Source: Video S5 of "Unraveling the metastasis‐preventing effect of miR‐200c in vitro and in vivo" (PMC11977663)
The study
The authors switch miR-200c on or off in human breast cancer lines and test how this affects metastasis in mice and cell migration in culture, from groups of cells to single confined cells.

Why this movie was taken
It is a control for the inducer doxycycline. By its caption, it shows one MDA-MB 231 Tripz Ctrl cell, which expresses a scrambled sequence plus red fluorescent protein (RFP) on doxycycline. The cell is on a fibronectin-coated dumbbell: two square islands joined by a thin bridge. Single panel, brightfield plus fluorescence. The caption gives the Hoechst-stained nucleus as blue and RFP as red; in the frames the nuclear area looks magenta and the dumbbell red, probably the Alexa647-labelled fibronectin. 10× objective; the methods give one image every 10 min, but no clock is printed. Scale bar 35 µm. The match to S5 rests on the supplied caption and file order; the frames carry no cell-line label, so a neighbouring MCF7 movie (S6 or S7) cannot be fully excluded.

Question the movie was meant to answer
How does a doxycycline-treated control cell behave on the two-island pattern over time, and does it change position?

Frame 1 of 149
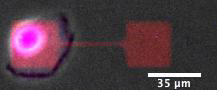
A single breast cancer cell, by the caption an MDA-MB-231 control expressing a scrambled sequence, is confined to a dumbbell of fibronectin: two islands about 30 µm wide joined by a thin bridge. Integrins grip fibronectin, and the surrounding surface probably resists adhesion, so the cell can crawl only along this track. In mesenchymal cells like these, Rac- and Arp2/3-driven actin assembly typically pushes out a lamellipodium, new adhesions anchor it, and myosin II contraction draws the nucleus and rear forward. To change islands, the cell must extend a protrusion along the bridge, find adhesion beyond it, and pull its nucleus across. The movie asks whether a cell given doxycycline without miR-200c induction still does this, so that later effects can be assigned to the microRNA.

The cell now sits on one island, and the other is empty. The Hoechst-stained nucleus lies in the corner away from the bridge, where the bright surround suggests a thick cell body. A dark, sharply curved margin runs along the bridge-facing side and one neighbouring side, slightly beyond the fibronectin, and is probably a ruffling or thickened lamellar edge. It reaches only the bridge entrance, so the cell may be polarised toward the bridge, but one frame cannot show movement.

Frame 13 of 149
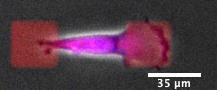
The cell has committed to crossing: its front is anchored on the second island, its rear has let go, and its nucleus is on the bridge. Commitment took three trials. The wide edge of frame 1 gave way within 10 min (one frame) to a process about half-way along the 44 µm bridge, which was gone 10 min later. A second process covered about three-quarters of the bridge over the next 20 min, then shrank by half in 10 min. A third reached the island's margin, slipped back about 6 µm, and only then took hold, so protrusions on the thin strip were probably easily lost for want of adhesion.

Once the tip reached the wide fibronectin, it spread into a lamella with a ruffled front that now nearly fills the island. The rear stayed pinned at two corners until then, and within about 20 min it shrank to a thin tail. New adhesions probably gave myosin II traction to overcome the rear ones and draw the nucleus forward. The nucleus, likely the bluer region near the far end of the bridge, appears elongated. Signal also fills the cell body, probably RFP, so the first note's nuclear outline is uncertain.

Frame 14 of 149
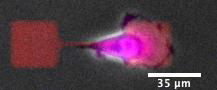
The cell has released its last hold on the first island and is pulling its rear in behind it, so the crossing is nearly complete. Within one frame, about 10 min, the tail tip moved roughly 25 µm, from inside the first island to mid-bridge, while the front, already near the far edge, gained little ground. Such a rapid shortening probably combines elastic recoil, once the final rear adhesions failed, with myosin II contraction. The sides still run taut from the island's corners to the tail, as expected of a cell under tension across non-adhesive ground.

The probable nucleus has moved to the mouth of the second island and looks rounder, suggesting that it relaxes as lateral squeezing eases. Cytoplasm has followed, probably carrying RFP into the lamella. The front's continuous ruffle has broken into patches, and a dark protrusion now reaches past a bridge-side corner, so edge activity is perhaps becoming less directed now that the far edge blocks further advance.

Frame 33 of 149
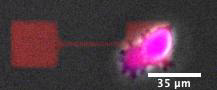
The cell finished its crossing, then repolarised and began to go back, but abandoned that attempt. Within 30 min of the last note its rear had cleared most of the bridge. Over the next 100 min or so the body contracted into a thicker, bright-rimmed mass toward the far side, while short-lived ruffles appeared at different corners. This supports the earlier suggestion that edge activity loses direction when the fibronectin ends: probably several Rac-driven fronts compete and none wins.

At frame 28 one front had prevailed, shooting about 30 µm onto the bridge within 10 min, with the body elongated behind it. It was already shrinking 10 min later, to about 19 µm, and a ruffled lamella then spread on the far side of the island. By frame 31 the bridge process was gone. Either it found too little adhesion on the thin strip to hold against myosin II tension, or the rival front drew the cell back. The cell now pushes a broad, ragged lobe past a bridge-side corner, while its thick body, probably containing the nucleus, sits toward the opposite corner. The control cell therefore remains motile without changing islands again so far.

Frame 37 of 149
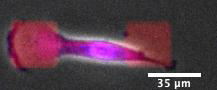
The cell is making its second crossing, back toward the first island, and this time without a stall. Within 10 min the off-pattern lobe gave way to a ragged front about 22 µm along the bridge; after another 10 min its tip was on the first island, roughly 30 µm further. The same thin strip held a protrusion, so poor bridge adhesion alone no longer explains the earlier failed attempt; competing fronts, or polarity that did not persist, now seem likelier.

The front then spread into a broad lamella while the rear stayed pinned at two far corners, with a concave edge between them, and the nucleus hardly moved. Once one corner released, the bluer, probable nucleus jumped about 22 µm to mid-bridge, elongated along it. Loss of rear anchorage probably let myosin II tension pull it forward, as in the first crossing. The body signal dimmed as the cell stretched, probably because it thinned. One tail still holds the remaining corner, so the transit is incomplete.

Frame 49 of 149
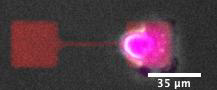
The cell completed its second crossing and soon made a third, so it is now back on the second island and clearly keeps hopping between the two. The second transit was held up before it ended: the front spread and ruffled at the far corners while a taut tail held the opposite corner, then slipped by only about 12 µm over half an hour. The tail then failed altogether, and within one 10 min step its end retracted almost 60 µm as the whole cell drew onto the first island. Persistent rear adhesion was probably the brake, and stored tension the drive once it broke.

Once free, the cell contracted into a thick, bright-rimmed mass. It did not divide, so this was probably myosin II contraction rather than mitotic rounding. It drifted to a bridge-side corner, then within 20 min sent a thick process almost to the second island, with one short tail behind. Twenty minutes later its body had moved roughly 50 µm and a lamella reached the far edge. Fewer rear anchors may explain this faster transit.

In the flattened cell the probable nucleus kept a compact outline about 17 µm long as it left the second island, so its jump to mid-bridge holds. Its hue changes where fibronectin signal begins, and once the cell thickens the body signal hides it.

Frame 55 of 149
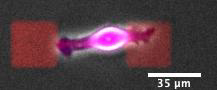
The cell has repolarised and is well into a fourth crossing, heading back toward the first island. It first contracted into a thick, rounded body, then within 10 min spread a broad ruffled lamella along the bridge-facing side. Ten minutes later only a narrow process had entered the bridge, while ruffles persisted at other edges. As those side ruffles faded, the process lengthened by about 8-16 µm per 10 min without stalling, and its tip now touches the first island. This supports the earlier idea that an attempt succeeds when one front outcompetes the others.

The rear held the far corner while the cell stretched, then slipped inward by about 15 µm in the last 10 min as the thick body, probably carrying the nucleus, moved a similar distance onto the bridge. Here the rear gave way before any lamella spread on the target island, so broad front anchorage is not required; adhesions along the strip probably supplied enough traction for myosin II. The ragged tail still grips the second island.

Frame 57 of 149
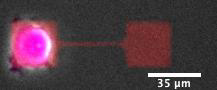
The cell has completed its fourth crossing and is back on the first island. In the first 10 min the front spread about 30 µm into a lamella that nearly filled the island, while the thick body moved only about 11 µm and stretched along the bridge. The rear thinned to a single thread but slipped only a few micrometres. In the next 10 min it let go, its tip retracting roughly 60-65 µm as the body travelled nearly 40 µm. Probably the new adhesions let myosin II load the last rear anchor until it failed, and elastic recoil added speed. This limits my frame 55 reading: early rear slippage needed no broad front, but final release came only after the lamella had spread.

The body is now compact and bright-rimmed, probably contracted as after earlier crossings, though one frame cannot exclude mitotic rounding. Dark protrusions past the far corners suggest that edge activity continues where fibronectin ends. On the bridge, signal filled the stretched body evenly, so the nucleus cannot be placed within it during this crossing.

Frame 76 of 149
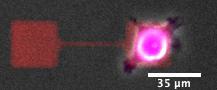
The cell made its fifth crossing and is back on the second island, where it has since wandered, with only one short, abandoned probe toward the bridge. Its compact shape at frame 57 was not mitotic rounding: within 30 min it pushed a ragged lobe past a bridge-side corner, and 30 min later it was stretched between the islands, undivided. A similar lobe preceded the second crossing, so such off-pattern probing may help a front find the bridge.

In transit, a ruffled lamella covered much of the target island while a tail held one corner of the first. The thick body hung beside the strip rather than centred on it, as expected if tension between end adhesions carries it.

Within 20 min of arrival a stub reached about 13 µm onto the strip, but it had almost gone 10 min later, by frame 67, as the body rounded up and ruffles spread on the opposite side. Over the next 90 min the body moved from one bridge-side corner across the island to its centre as ruffles shifted between edges. Protrusions now reach past three corners and the far edge, so probably no single Rac-driven front dominates.

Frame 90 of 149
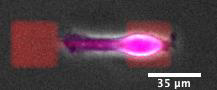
The cell has ended its long wandering and begun a sixth crossing, toward the first island. For about 90 min after frame 76 its axis kept swinging as different corner protrusions won briefly. At frame 81 it lay against the bridge mouth yet then withdrew toward a far corner, so reaching the bridge is not enough; a front must persist there. Corner lobes also formed during this wandering without an immediate crossing, which weakens my idea that they help find the bridge.

By frame 88 a process had entered the bridge by about 10 µm, and in the next 20 min it lengthened by roughly 30 µm as most side ruffles vanished. Its fanned tip is now just short of the first island. The process is wider than the strip, so it probably overhangs non-adhesive ground from a narrow line of adhesions. The body has narrowed along the bridge axis but barely advanced, held by a short rear anchor at the far edge, consistent with tension building before release.

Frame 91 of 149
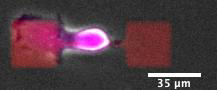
The cell has fired off its sixth crossing in a single 10 min step: its front has taken hold of the first island, its rear has left the second, and its thick body now sits on the bridge. The tip that was just short of the island has become a lamella reaching the far edge, about 34 µm further on. Ruffles run past that edge's corner and along a neighbouring side, so actin assembly is probably strong where fibronectin ends.

The body and the rear each moved a similar distance, about 33-36 µm, which fits the tension I inferred at frame 90 being released. New adhesions on the wide island probably let myosin II overcome the short rear anchor, as in the fourth crossing, but spreading and release fall within one interval, so their order is not resolved. The body is a blunt teardrop rather than a stretched spindle, suggesting partial recoil. A small dark remnant behind it on the bridge is probably the retracting tail, though it could be membrane left behind.

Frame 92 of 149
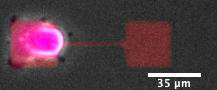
The cell has completed its sixth crossing and is back on the first island. In this 10 min its thick body and its rear edge both moved about 31 µm, nearly as far as in the previous interval, leaving the bridge empty. Elastic recoil normally dissipates within seconds to a few minutes, so transport sustained over two intervals probably also needed continuing myosin II contraction against adhesions on the island. The dark remnant on the strip has gone, which favours a retracting tail over membrane left behind.

The teardrop has shortened into a rounded, bright-rimmed body that still slightly overhangs the bridge mouth. The earlier crossings ended in a similar compaction without division, so this is probably contraction again. The long ruffle along the island's side has broken into dark patches at both far corners and one bridge-side corner, suggesting that the dominant front is giving way to scattered edge activity. A small dark spot beside the bridge could be a last retraction fibre or a new protrusion.

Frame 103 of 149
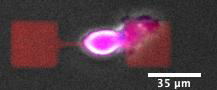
The cell is most of the way through its seventh crossing, back toward the second island, after a much shorter stay than its last long wandering. Ruffles first worked the edges away from the bridge; then a lobe at a bridge-side corner was followed within 10 min by a process on the strip. That process grew about 30 µm in 20 min without stalling, so a new dominant front can probably arise quickly.

The front then hung at a near corner of the second island for about half an hour, while the rear held the far corner of the first and even spread a little there. The cell was drawn into a spindle about 85 µm long, slanting beside the strip, which again suggests tension between end adhesions. In the last 10 min the rear let go and moved almost 50 µm, and a ruffled lamella covered about half the island. Their order within that step is unresolved, but full coverage was not needed. The thick body has recoiled into a blunt teardrop on the bridge, narrowing to a neck where it meets the lamella.

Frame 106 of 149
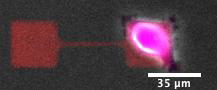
The cell has completed its seventh crossing and is back on the second island, where its front has turned along the far edge instead of breaking up at once. In the first 10 min the rear cleared the bridge, moving about 24 µm, and the thick body followed by a similar distance. It then slowed to roughly 4-6 µm per 10 min, as expected once the tension of the crossing is spent and the body moves only as fast as the front leads.

Meanwhile a narrow lobe pushed about 6 µm past the far edge, then gave way to ruffles running along that edge to the next corner. Probably the lobe found no fibronectin to hold, while neighbouring actin assembly over the island gained adhesions and steered polarity around. The body now tapers toward this corner, at an angle to its entry path. Small dark protrusions persist at two other corners, so competing fronts or residual anchors remain. The undivided cell again looks contracted, with no return visible yet.

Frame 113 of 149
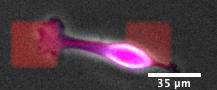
The cell is now well into its eighth crossing, toward the first island, with its front spread there while its rear still grips the second. The far-corner front of frame 106 did not hold: within 20 min that taper had withdrawn and the body had rounded up. Edge activity then worked along the adjoining side, and the body followed until a lobe formed at the bridge-side corner. Polarity therefore seems to have migrated around the island's perimeter, probably as each front met non-adhesive ground and a neighbour took over.

Within 10 min of the lobe, a broad, fingered process reached about 22 µm along the bridge; 10 min later its tip was roughly 36 µm further on, forming a ruffled lamella. As before the seventh crossing, a corner lobe came just before bridge entry, though earlier ones led nowhere.

The body has moved only about 14 µm but has stretched into a spindle hanging beside the strip, with a thin tail to the far corner. This suggests rising tension before rear release.

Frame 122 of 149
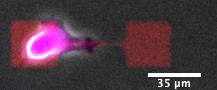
The cell has completed its eighth crossing and, after about an hour on the first island, is starting a ninth toward the second. The tension suggested at frame 113 was released within 20 min: the rear retracted roughly 75 µm and cleared the bridge, while the body travelled about 55 µm. The body then rounded at the island's centre without dividing, and small protrusions changed corners.

A taper to one far corner briefly drew the body to that edge, but ruffling next moved along the adjoining side to the bridge-side corner, and within 10 min a process reached about 23 µm onto the strip. This supports fronts relaying around the perimeter until one meets the bridge, and it is the third crossing in a row preceded by a bridge-side corner lobe. The fanned tip probably overhangs non-adhesive ground, while the body slants toward the bridge. The far-corner anchor seen 10 min earlier has gone, so this rear is letting go before the front reaches the second island, much as at frame 55.

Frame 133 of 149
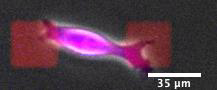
The ninth crossing I announced at frame 122 failed, but the cell has turned back and is now well into a successful second attempt. Over 30 min the first process grew until its fanned tip just touched the margin of the second island, and the body moved onto the bridge mouth. In the next 10 min the process withdrew completely, the body fell back about 15 µm, and a ruffled lamella reached the opposite far corner. Probably the ragged, still-spread rear became a competing front before the tip could spread on wide fibronectin, so bare contact does not commit the cell.

That reversed front collapsed within 10 min. A lobe formed at the bridge-side corner, and a new process then grew about 40 µm in 20 min and anchored on the second island, while the rear gripped the far edge of the first, giving a spindle almost 90 µm long. Since then the front has forked into two arms with a concave edge between them, and the rear has slipped about 20 µm toward a bridge-side corner. The body has advanced about 13 µm, slanting between these anchors under tension, with final rear release still to come.

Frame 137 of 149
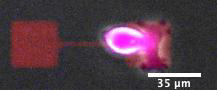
The control cell has won a tug-of-war with itself and released onto the second island, nearly completing its ninth crossing. The rear slippage I read at frame 133 as the approach to release did not continue: over the next 30 min that rear became a competing front, regrowing about 20 µm across the first island to its far edge, while the body stayed almost still on the bridge. Two opposed fronts were probably pulling with similar force.

The balance tipped once the forked front on the second island filled in as a ruffled lamella. Within the following 10 min the opposite arm retracted about 60 µm and the body moved nearly 30 µm. Lamella spreading was visible before release here, as in the fourth crossing, so broad front adhesion probably let myosin II overload the other anchor. A rival front had reversed the previous attempt, when the tip had only just touched the second island.

The body has recoiled into a blunt teardrop overhanging the bridge mouth, with dark ruffles at the island's corners.

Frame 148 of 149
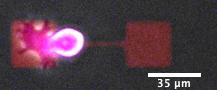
The control cell has made a tenth transit and is almost fully back on the first island, so it is still switching sides roughly 24 h into the movie. After the ninth crossing it compacted on the second island without dividing, and protrusions competed at several corners. A stub at the bridge mouth grew to about 17 µm over 20 min, then shrank to about 6 µm as the body swung to a far corner. It regrew instead of vanishing, and within 30 min its tip reached the margin of the first island. This supports persistence at the bridge, even through a setback, more than a corner lobe alone, as the step that selects direction.

In the next 10 min a ragged lamella spread over about half of the first island while the rear still gripped and ruffled at the far edge of the second, stretching the cell to almost 100 µm; the body advanced only about 11 µm. In the last 10 min the rear retracted about 60 µm and the body moved over 30 µm. Front spreading thus came before rear release, as in the fourth and ninth crossings, probably because it gave myosin II the traction to overcome the last anchor.

Doxycycline plus the scrambled sequence therefore does not abolish hopping, though one cell without an untreated comparison cannot exclude subtler effects.

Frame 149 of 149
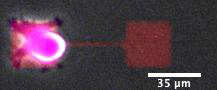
The cell has essentially completed its tenth crossing, and its advance is slowing as it settles onto the first island. In this 10 min its rear edge and thick body each moved only about 12 µm, against about 60 and over 30 µm in the 10 min before. This again suggests that a fast, tension-driven release gives way to slower myosin II contraction against island adhesions. The neck between body and lamella has broadened as the body merged into the spread cytoplasm, although its rear still overhangs the bridge mouth by several micrometres.

The ragged lamella has reorganised into dark protrusions at all four corners, with a gap at the middle of the far edge. Probably no single front dominates, as after most earlier arrivals, so the next direction is undecided.

Over almost 25 h, at 10 min per frame, this undivided control cell made ten transits and abandoned several attempts. It therefore clearly changes position repeatedly on doxycycline; whether the drug alters its hopping rate would need untreated cells.

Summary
Fibronectin confines this cell to two islands and a bridge, so its polarity is expressed as hops between them. A ruffled front, probably driven by Rac and Arp2/3, enters the bridge and anchors on the other island. The cell stretches into a spindle up to almost 100 µm long, then its rear releases, often within one 10 min step, and its thick body is pulled across, probably by myosin II aided by elastic recoil. On arrival the body compacts, edge activity scatters among the corners, and a new front eventually dominates. MDA-MB-231 cells on plain fibronectin stripes likewise lose their front at the repellent edge, compact and repolarise (PMC7153896).

At 10 min per frame, the cell made ten transits in about 24.7 h. The first was nearly complete by 2.2 h, after two processes had been extended and lost. It was back on the second island for the third by 8 h, and after the fifth it stayed there for about 4 h before the sixth, at about 15 h; other stays lasted about 0.5–3 h. The eighth was under way at 18.7 h, and the tenth was essentially complete at the end. Other attempts failed, notably at 4.5–5.0 h and 20.2–20.8 h, with a short probe at 10.8 h. The cell never divided.

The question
The movie clearly answers whether this cell changes position: it does so repeatedly. It occupies the first island in frame 1, the second in frame 49, is crossing back in frames 91 and 113, and is on the first again in frame 149. Frames 13–14, 57, 76, 106 and 137 show other transits or arrivals. Persistent hopping is what other work reports for MDA-MB-231 cells on this geometry (PMC12392504). Doxycycline with the scrambled sequence therefore did not abolish protrusion, rear release or hopping.

As a control it answers only partly. With one cell and no untreated comparison, it cannot show whether doxycycline changes hopping rate or speed; in an earlier microlane study, doxycycline had no significant effect on the motility of such control cells (PMC6867627). The cell's identity rests on the supplied caption, but the MCF7 cells in Videos S6 and S7 lack its whole-cell signal and did not change islands, so a mix-up with them is unlikely.

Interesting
1. Bare contact did not commit the cell. After frame 122 its tip touched the margin of the second island, then withdrew within 10 min as an opposite front spread. In three crossings (frames 56, 136 and 147) a lamella visibly spread on the target before the rear let go. Commitment may need wide adhesion or loss of rival fronts. The reversal is clear, the cause uncertain. Test with Rac and paxillin reporters, local Rac photoactivation, and varied bridge widths.

2. Edge activity sometimes moved around an island's perimeter until it met the bridge (frames 106–113 and before 122). Fronts may fail on non-adhesive ground while neighbours take over; a model in which polarity decays off the pattern reproduces persistent hopping (PMC12392504). Confidence is moderate, as the sequences are few. Test by tracking edge velocity in many cells, on circular versus square islands.

3. The body often hung beside the strip (frames 63, 102, 113), then moved fast once the rear released. Tension between end adhesions may carry it. The geometry is clear, the force inferred. Test with traction microscopy, laser cutting of the tail and blebbistatin, imaging every few seconds to separate recoil from contraction.

